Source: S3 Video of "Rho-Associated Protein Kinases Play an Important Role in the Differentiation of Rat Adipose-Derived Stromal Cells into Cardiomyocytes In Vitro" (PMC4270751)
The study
The authors isolate stromal vascular fraction cells, containing adipose-derived stromal cells (ADSCs), from subcutaneous fat of 18-day-old male Sprague Dawley rats. They plate them in a semisolid methylcellulose medium (MethoCult GF M3534), ask whether they can become functional cardiomyocytes in vitro, and test the role of Rho-associated kinases (ROCKs) with the inhibitor Y-27632 and siRNAs.

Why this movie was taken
It is part of the basic description of the cultures over time, and shows a late stage, about day 18 after plating. It appears to be the untreated culture (no ROCK inhibitor), although the caption does not say so. Single panel, transmitted light (the paper describes an inverted phase-contrast microscope), with no fluorescent marker, so grey levels report only cell shape and texture. The paper calls the long, tube-shaped structures at this stage myotube-like. Frame interval, playback speed and scale are not given; no clock or scale bar is printed. The file has many repeated frames (1584 in all).

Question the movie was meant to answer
How are the cells arranged at this stage, do they move or change shape, and if so how do the movements in different parts of the field relate in time?

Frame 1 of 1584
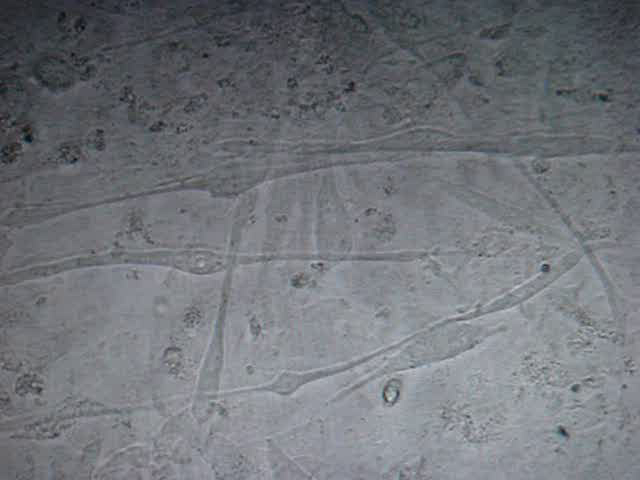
Stromal cells from rat subcutaneous fat have, by about day 18 in semisolid medium, produced long, tube-shaped cells lying over a layer of flatter, granular cells. The tubes run across much of the field and cross or meet at several points, forming an open network. One carries a lens-shaped swelling that probably holds a nucleus, and another widens into a spindle with tapering ends, as expected of cells that elongate and perhaps fuse or join end to end. The dark granular clusters between them are probably lipid-laden or dying cells, and unlabelled optics cannot settle which.

In muscle cells generally, depolarisation raises cytosolic calcium, which lets myosin pull on actin in sarcomeres. Cardiomyocytes pass the excitation on through gap junctions and so beat together, whereas mature skeletal myotubes are largely uncoupled. ROCK acts on a different actomyosin pool: it sustains myosin light chain phosphorylation and stress-fibre tension, which can influence cell shape and fate.

The movie therefore probes whether these tubes shorten spontaneously and whether separate ones share a rhythm. This frame shows only their arrangement. The smooth outlines reveal no striations at this resolution, and crossing tubes may merely overlap, so contractility, coupling and cardiac identity all remain open.

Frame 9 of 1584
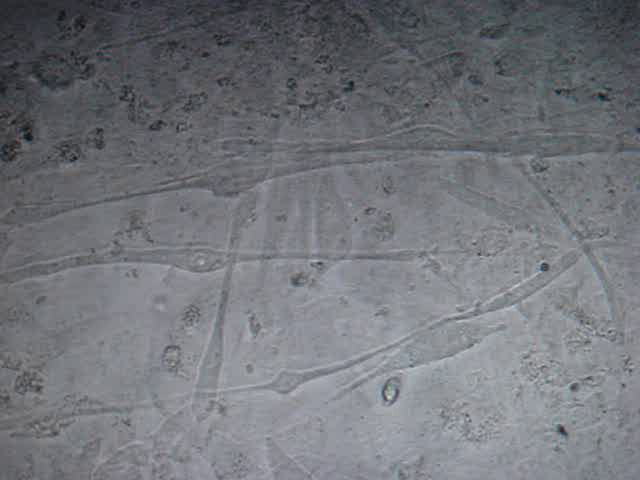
The upper tube and the upright tube probably begin a first contraction together at the close of this short stretch. The step in the upper tube's lower edge slides inward, toward the crossing with the upright tube, while the upright tube's lower end is drawn up along its axis. Before that the tubes hold their length. A larger displacement is shared by tubes, granular clusters and the rounded cell, so that part is movement of the whole field; what marks a cell's own pull is the small shift left over, which the clusters do not follow.

In a muscle-like cell, a rise in cytosolic calcium would let myosin pull on actin and shorten the tube in this way, though neither is reported here. The stretch is shorter than one later-testable cycle of contraction and relaxation, so a single shared movement could be chance and says nothing yet about rhythm. The middle tube's nucleus-bearing swelling, the lower tube and the spindle keep their shapes.

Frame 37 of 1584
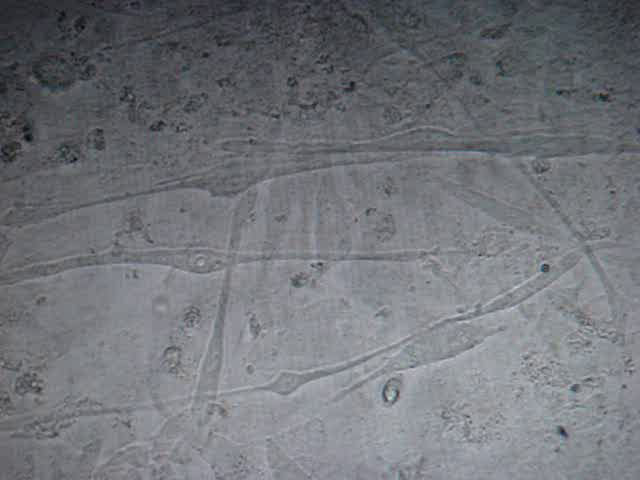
The upper tube and the upright tube now contract and relax repeatedly, about two and a half cycles each, and do so nearly together. The step in the upper tube moves in and out along the axis, and the upright tube's lower end is pulled up and released. Both are relaxed at the end, which is why the start and finish look alike and a comparison of those two moments alone would suggest rest.

Fast, reversible shortening along the long axis fits a calcium-driven twitch cycle better than slow, ROCK-dependent remodelling, though calcium is not reported. The granular clusters away from the tubes do not take part, so drift cannot explain it. The lower tube and the spindle show no comparable movement. Two tubes moving together over so few cycles could share an electrical connection, tug on each other where they cross, or simply happen to coincide; only a longer run can separate these.

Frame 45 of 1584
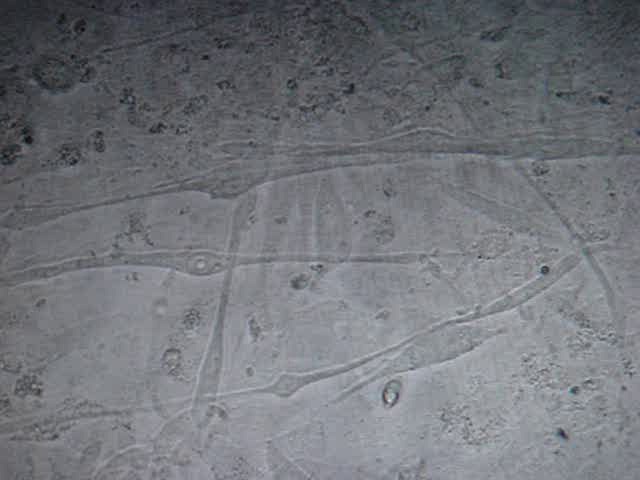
The upper and upright tubes complete another contraction and are relaxed again by the end. The upper tube's step is drawn well toward its crossing with the upright tube and then slides back toward the narrow arm, while the upright tube's lower end is pulled up and released at about the same time. The large vertical jump of the whole scene is shared by every cluster and cell and is not part of this movement.

The tubes return to their resting outline within a few frames, as expected if calcium is cleared quickly and elastic attachments restore length. The two tubes remain nearly in step, but only a few beats have passed, so shared timing is not yet evidence of coupling. The lower tube, the spindle and the rounded cell show no beat of their own. The faint upright outlines between the upper and middle tubes keep their place, so no new process is growing.

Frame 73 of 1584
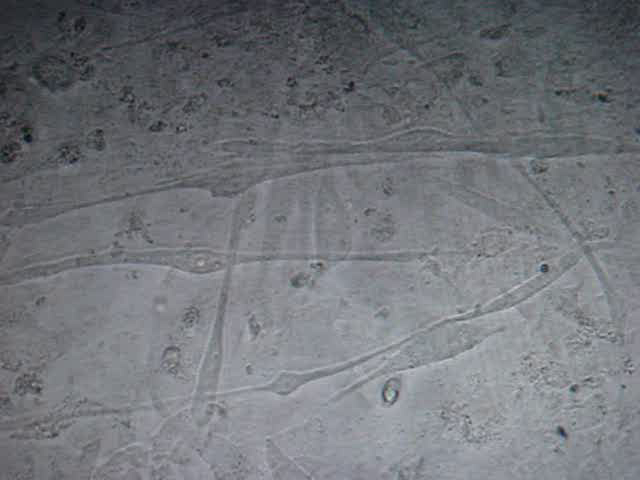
The upper and upright tubes keep beating, with about two and a half more contractions each. Their outlines swing by the same small amount as before and return to the same rest position, so the cycle is neither fading nor building into a sustained contracture. That repeatability suggests each tube recovers its excitability between beats, probably by clearing calcium and restoring its membrane voltage, neither of which is seen directly.

The two tubes contract at about the same moment early on, but their timing begins to separate as the upright tube runs slightly ahead. If an electrical junction locked them beat for beat, this separation should not grow. The lower tube, the spindle and the isolated round bodies share only the drift of the whole field, so contraction is restricted to particular tubes and is not a property of every elongated cell here.

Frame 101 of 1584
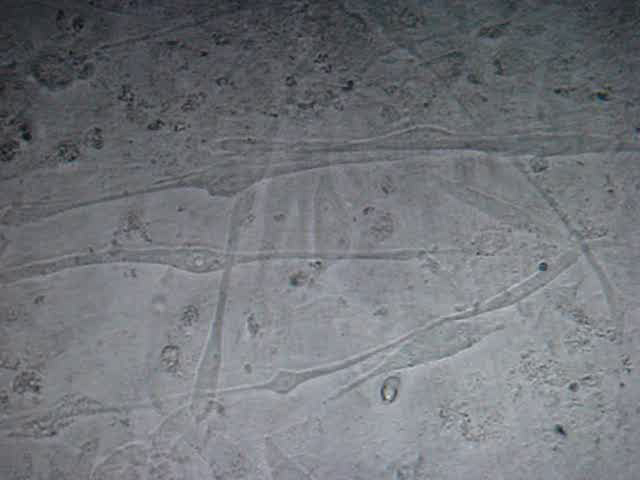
The upper and upright tubes continue to beat, and by the end they are clearly out of step: the upright tube's lower end is pulled up in contraction while the upper tube's step lies relaxed toward its narrow arm. A few beats earlier the two had shortened together. The upright tube therefore probably has its own pacemaking drive, running slightly faster at present, and is not simply being tugged or triggered by the upper tube.

Each tube still returns to the same resting length between beats. The oblique tube on the far side of the network and the lower tube keep their courses, and the lower tube and the spindle do not shorten. The granular clusters lying away from the tubes do not follow either beat, which again sets the contractions apart from the slow drift of the field. Over so few beats, the slip in timing could still be an irregular interval in one cell.

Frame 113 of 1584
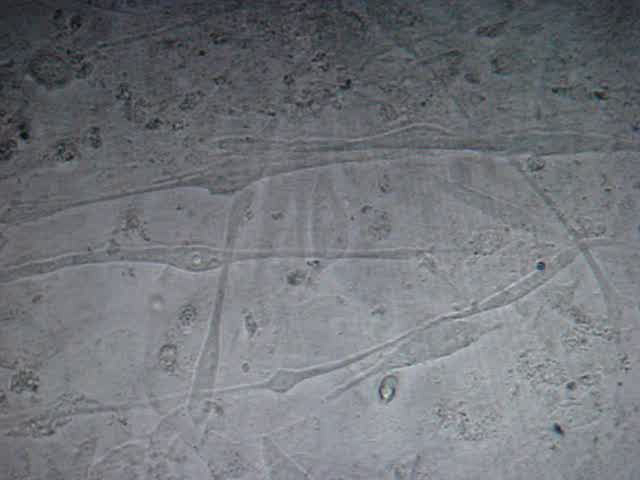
The upper and upright tubes each pass through about one more cycle, and they remain out of step. The movement sampled here is smaller than in the stretches before, but with only a handful of moments the peak of a brief twitch can be missed, so this need not be a weaker contraction. The tubes' resting arrangement is unchanged.

The nucleus-bearing swelling, the lower tube and the spindle do not show a contraction of their own, and the gap between the spindle and the rounded cell is still open. Tubes, clusters and loose bodies share one larger drift of the whole field. The faint upright cell outlines and the thin edges at the bottom of the network look crisper, which a change in image sharpness explains more simply than spreading. One cycle adds little to the comparison of the two rhythms beyond showing that neither has stopped.

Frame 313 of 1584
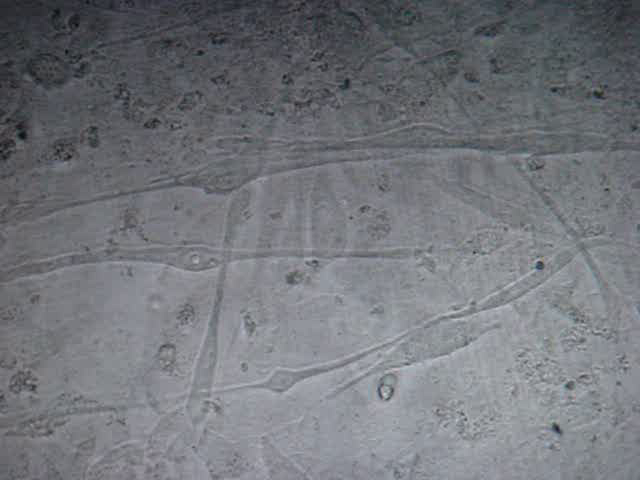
The upper and upright tubes beat throughout this longer stretch at separate rhythms: about 16 to 17 contractions in the upper tube and one more in the upright tube, so their relative timing slips through a whole cycle. In each tube the two ends move toward each other and then apart, the mark of active shortening, not drift. The upper tube's step moves inward toward the crossing as its far end moves the opposite way; at the final moment the step lies toward the narrow arm, so the tube is extended and not contracted. A strand along the upper tube's edge also moves with a faster component, near every 7 to 8 frames, perhaps a third unit.

Independent beating of individual fat-derived cells before they join is described in other cultures (PMC5290532). Each tube here probably has its own pacemaking drive.

The middle tube is nudged at the upright tube's rhythm where the two cross, probably passively. The rounded cell divides into a bright and a paler lobe, and the paler one nears the spindle.

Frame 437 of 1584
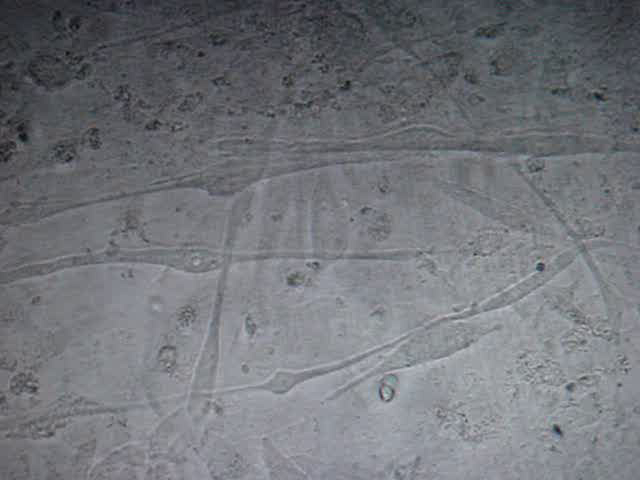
The upper tube and the upright tube each beat about ten more times. From its extended shape the upper tube shortens almost at once: its step moves away from the narrow arm and toward the crossing, because this part is being drawn inward. It then returns toward the arm as the tube lengthens, and repeats. The earlier look of a plump swelling pushed into the arm therefore belongs to the long phase of the cycle.

In a muscle-like cell, myosin pulling on actin would drive the inward stroke, and calcium removal plus elastic attachments the return; none of this is measured. The upright tube now runs marginally slower than the upper one, reversing the earlier difference, which fits two fluctuating pacemakers better than a fixed delay between coupled cells.

The middle tube near its crossing keeps moving with the upright tube. The lower tube and the spindle show no beat, while the rounded cell's paler lobe comes almost against the spindle.

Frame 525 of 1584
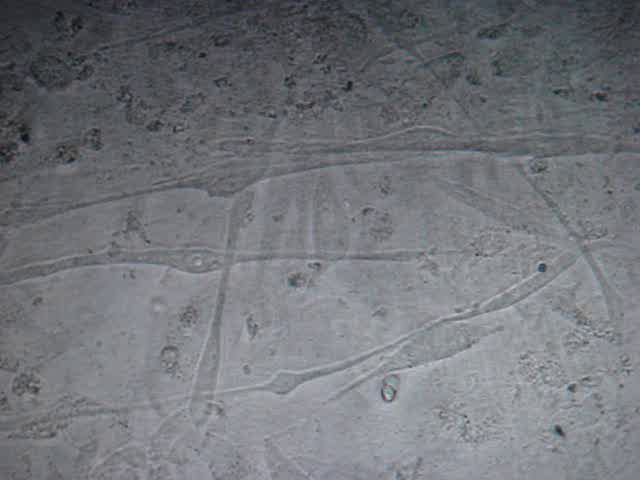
The upper tube beats about seven and a half times and the upright tube about seven, so neither is resting. Their relative timing shifts by nearly half a cycle, with the upper tube now the faster. The upright tube's contractions look like brief twitches: its two ends are drawn together for a small part of each cycle and spend most of it apart. That shape suggests rapid activation followed by a longer, low-calcium pause, though calcium is not reported.

The middle tube beside the upright tube is displaced once per upright beat, not once per upper beat. It is probably dragged where the two touch, since its own length shows no separate rhythm, but a contraction triggered by the upright tube cannot be excluded. The lower tube and the spindle stay still relative to nearby clusters. Steady beating in two tubes beside quiet ones indicates that not all the elongated cells have become contractile, or that some are not being excited.

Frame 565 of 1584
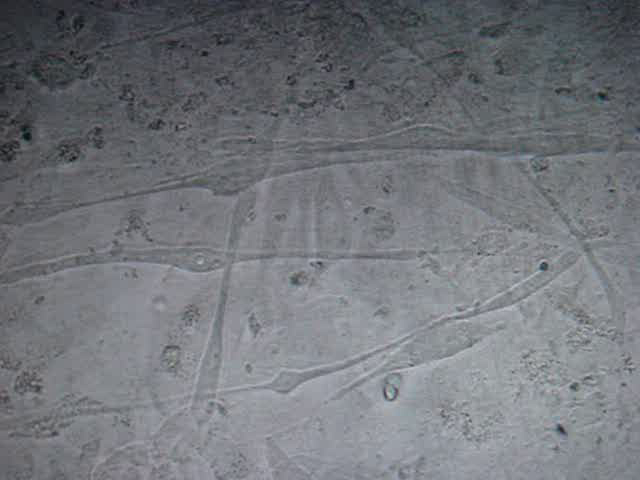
The upper and upright tubes each beat about three more times, with no pause. The upper tube's stroke carries parts well beyond itself: its far end and the oblique tube attached near there move opposite to the step, and the small dark body where the lower tube meets the oblique tube follows faintly. Contractile force is thus passed along the network mechanically, and the oblique tube needs no excitation of its own to explain its movement.

The two tubes remain out of step with one another. Movement that follows the upper tube at its attachments, while the upright tube keeps a different time despite crossing it, suggests that the crossing transmits too little force or current to entrain the two. The lower tube's widening and the spindle show no beat. Three cycles are too few to measure any change in rate.

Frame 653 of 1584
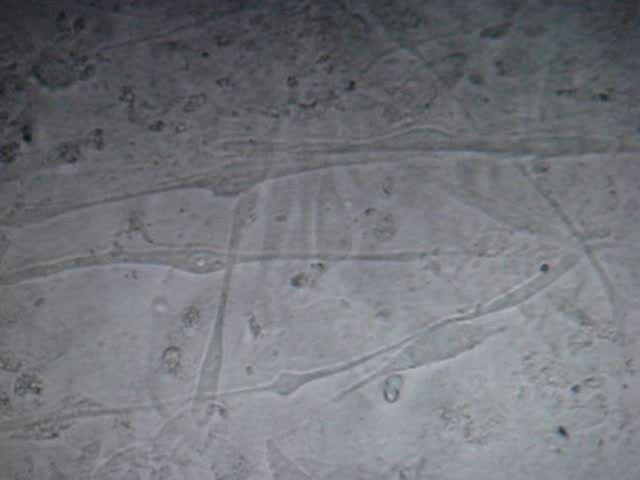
The upper and upright tubes each contract about seven more times, and their strokes are as large as before, so there is no sign of tiring. The upper tube is slightly the faster and its timing moves on by about a third of a cycle relative to the upright tube. In muscle-like cells such a shift would arise if each membrane reaches threshold on its own schedule.

The middle tube continues to be nudged at the upright tube's beat, and the small dark body near the oblique tube moves faintly with the upper tube. The lower tube and the spindle do not shorten. The rounded cell's paler lobe now lies against the spindle's edge while its bright lobe shrinks slowly, with no relation to either beat.

The granules in the flat cells fade only at the end and across the whole field, which a momentary loss of sharpness explains better than cells losing lipid or detaching.

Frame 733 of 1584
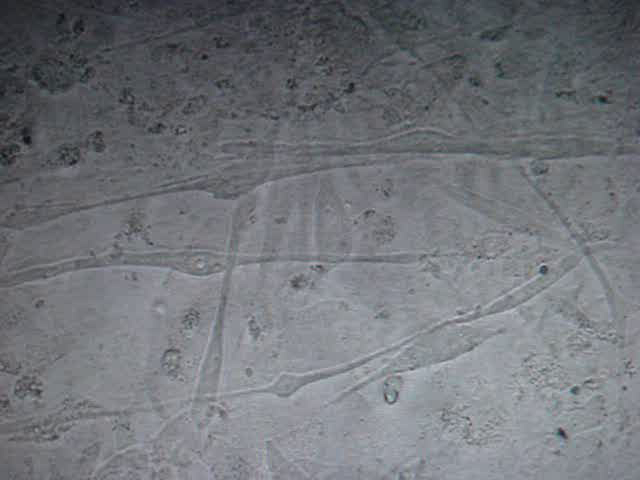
The upper and upright tubes each beat about seven more times, now at almost the same rate. They contract at nearly opposite moments for much of the stretch, so one is shortening as the other lengthens. Opposite timing can look like an exchange between partners, but the earlier slips make it more likely that two independent rhythms of similar rate have simply reached this alignment.

Similar rates do not require communication: cells of one origin, at one temperature and in one medium would be expected to have similar pacemaking currents and calcium handling, which is a guess here. The middle tube keeps following the upright tube at their crossing, while the lower tube and the spindle stay still.

The flat cells' granules become distinct again in the same places soon after fading, so these cells kept their contents and attachments. The paler part of the rounded cell stays against the spindle.

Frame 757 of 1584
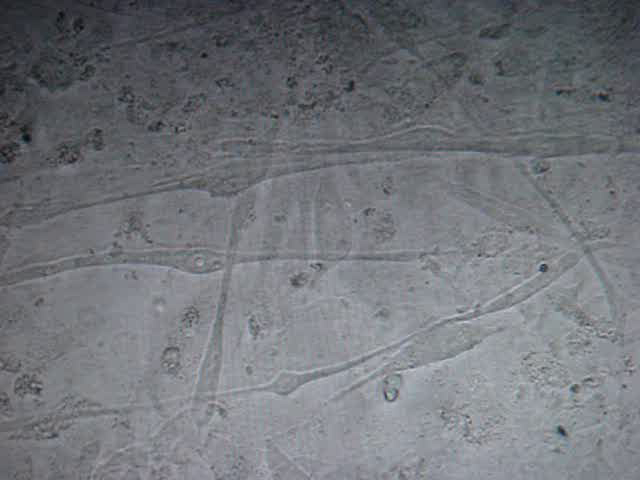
The upper and upright tubes each beat about twice more. At the end the upper tube is extending: its step moves back toward the narrow arm, and its far end moves outward, so the plumper look beside the pinch marks the return to full length and not a new contraction. The contracted position, with the step drawn toward the crossing, comes just before.

The upright tube is relaxed as the upper one lengthens and contracts soon after, so the two still take turns more than they coincide. Over two beats this alternation cannot be told from chance alignment. Each upper beat probably begins with a calcium rise and ends as the stores refill and attachments recoil, on a rhythm that has not been interrupted.

The lower tube and the spindle keep their shapes, and the middle tube moves only with the upright tube at their crossing.

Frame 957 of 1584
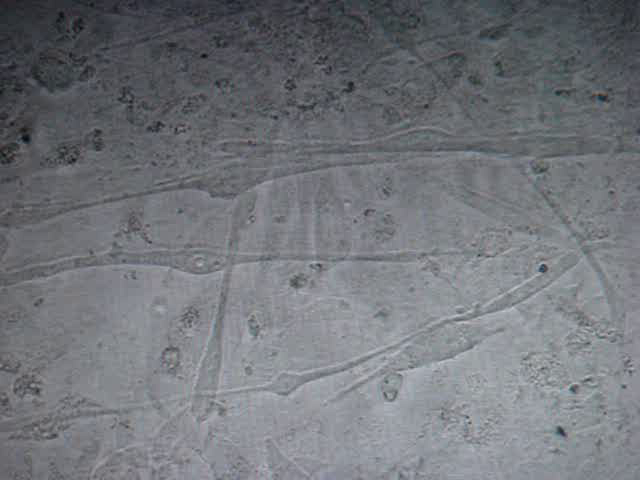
The upper and upright tubes each beat about 17 times in this stretch and stay close to opposite phase for most of it. This is the longest near-constant alignment so far. It could reflect weak interaction, for instance a tug at the crossing or a faint electrical link, or two rhythms that happen to match in rate; because the earlier alignment slipped, the second reading is safer.

Both tubes keep their full stroke and recover fully after each beat, as expected of cells whose calcium release and uptake are balanced from cycle to cycle. The faster component along the upper tube's edge also persists. The middle tube is moved once per upright beat, whereas the lower tube and the spindle remain quiet.

The rounded cell changes on a much slower scale: its bright, sharply bounded part shrinks while the paler part rests on the spindle. It may be settling onto the spindle or blebbing and dying, and the beats do not explain it.

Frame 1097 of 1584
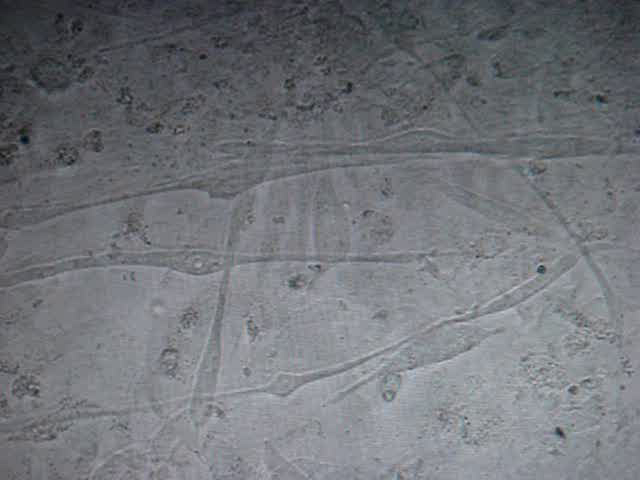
The upper and upright tubes each beat about twelve more times, but the upper tube runs slightly faster, so the near-opposite timing dissolves and the two contract close to together by the end. A stable junction would be expected to restore a preferred alignment; here it is lost without any visible change in the tissue. That favours separate pacemaking drives in each tube.

The upper tube's step and far end still move in exact opposition, and the upright tube's two ends likewise, so each tube shortens as one unit along its length. Within a tube, activation therefore probably spreads much faster than the interval between sampled moments, whether along one fused membrane or through junctions between joined cells.

The middle tube follows the upright tube at their crossing. The lower tube and the spindle show no beat, and the rounded cell's bright part continues to shrink against the spindle.

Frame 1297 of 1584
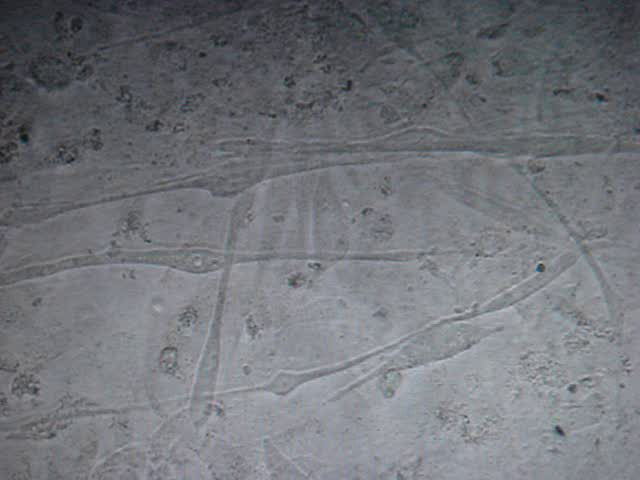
The upper and upright tubes keep beating, about 17 and 18 times respectively. The upright tube is now the faster and gains nearly a whole beat, so the pair drifts from contracting together through opposite timing and almost back again. The rate difference has thus changed sign more than once, as two fluctuating pacemakers would give and a constant conduction delay would not.

Neither tube shows a missed stretch or a lasting contracture. In other fat-derived cultures, clusters of joined beating cells contract synchronously and are thought to be electrically connected (PMC7810870); these two crossing tubes do not behave that way.

The middle tube still moves with the upright tube alone, and the lower tube and the spindle remain still. The rounded cell has lost most of its bright lobe and lies against the spindle as a pale body. Thin curved edges of the flat cells look clearer, probably through a slight focus change and not spreading.

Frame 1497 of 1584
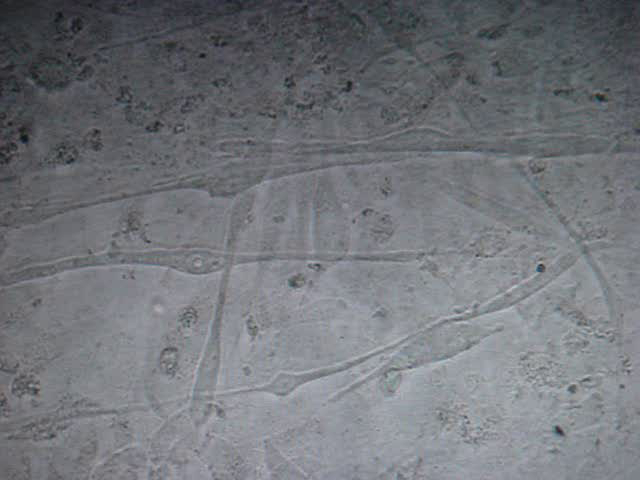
The upper and upright tubes each beat about 17 times. The sharpening and softening of the notch in the upper tube is the beat itself: the step is drawn toward the crossing as the tube shortens and returns toward the narrow arm as it lengthens. The two tubes finish with similar counts, yet their relative timing first slips by about half a cycle and then returns, so equal totals here do not mean that they are locked.

The short-term wandering of each rhythm suggests variation in how soon each membrane or calcium store is ready to fire again, a guess without voltage or calcium signals. Mechanical contact is not enough to align them, even though the middle tube, lying across the upright one, is visibly nudged at every upright beat.

The lower tube and the spindle remain quiet. The rounded cell, now pale and weakly outlined, stays against the spindle.

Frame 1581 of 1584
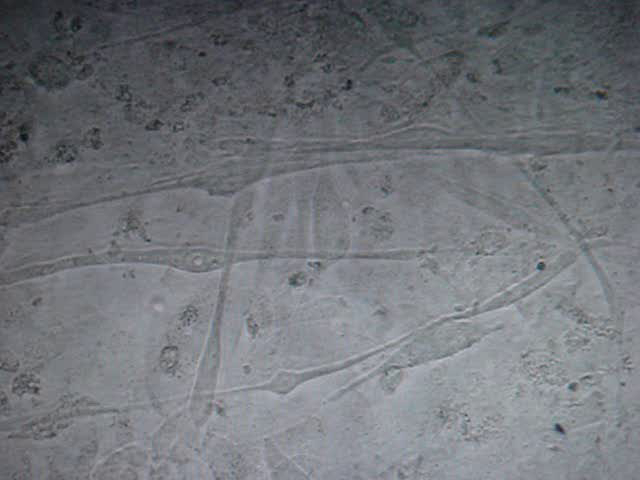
The upper and upright tubes are still beating as the movie ends, about seven contractions each, with the upright tube gaining more than half a beat. Their strokes are undiminished, so neither tube has tired or stopped; the near-resting outline of the last moment is only one phase of the cycle.

The upper tube's ends again converge and separate along its axis, and the upright tube's ends do so at a different time. The middle tube moves with the upright tube at the crossing, which passive pulling explains, and the lower tube's widening and the spindle show no detectable beat. The rounded cell remains pale against the spindle.

At least two tubes thus contract rhythmically and shift in relative timing to the end. Such separate rhythms argue against effective coupling between these two, but they do not decide cell type: young cardiomyocytes not yet joined by gap junctions and spontaneously twitching skeletal-like myotubes could both behave this way.

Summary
By about day 18, fat-derived stromal cells had formed an open network of long, tube-shaped cells over flatter, granular cells, and at least two of the tubes beat throughout the movie. The upper tube contracted about 135 times and the upright tube crossing it about 136 to 137 times, each roughly once every 12 frames. In both, the ends moved toward each other and back, with an excursion of about one to three per cent of the tube's length. If they are muscle-like, calcium-triggered myosin pulling would shorten them, and calcium removal plus elastic recoil would restore them; none of this was measured.

The upright tube shortens in brief twitches with longer rests. Where it crosses the middle tube, it nudges that tube and its nucleus-bearing swelling at every beat, and the upper tube drags the oblique tube near its far end. The lower tube and the spindle showed no detectable beat. Separately and slowly, the rounded cell beside the spindle split into a bright and a pale lobe; the pale part came against the spindle while the bright part faded.

Real times are unknown, and a still faster rhythm could appear slower at the sampling available.

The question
The movie answers most of it. Elongated tubes cross and meet over a flatter layer, and this arrangement persists. Some tubes change length rhythmically; others stay still or are moved passively by their neighbours.

The two clearly beating tubes have nearly equal average rates but are not locked. They contract together at first, drift apart, slip through a whole cycle between frames 113 and 313, stay near opposite timing between about 757 and 957, and drift again after that. The tube that is faster changes several times. Their timing over the whole movie is no more consistent than when one record is shifted against the other. So the rhythms are separate, and effective coupling between these two tubes is unlikely, although a weak interaction is not excluded. Within each tube, both ends move together in time. Cardiac or skeletal identity stays open.

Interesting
1. Two crossing tubes keep separate rhythms of similar rate. In other rat fat-derived cultures, individual cells first beat independently and concurrent beating follows fusion (PMC5290532); in a mouse culture, joined clusters contracted synchronously (PMC7810870). These tubes may not yet have formed working junctions, or may be of a type that does not couple. My confidence in separate rhythms is high, and in the reason low. Dye transfer, connexin staining and stimulation of one tube during calcium imaging would test it, with troponin and MyoD staining for identity.

2. The strand along the upper tube's edge also moves with a faster component, about every 7 to 8 frames, whose rate varies independently of the slower beat. It may be a third cell lying beside the tube, or a complex or undersampled waveform of one cell. My confidence is moderate that it is real and low on its source. Faster imaging with a membrane dye would separate them.

3. The rounded cell beside the spindle fades and comes into contact with it over the whole movie. It may be attaching, as before fusion, or blebbing and dying. I am confident of the change but unsure of the cause. Viability and membrane dyes, and mixing two differently labelled populations, would tell.

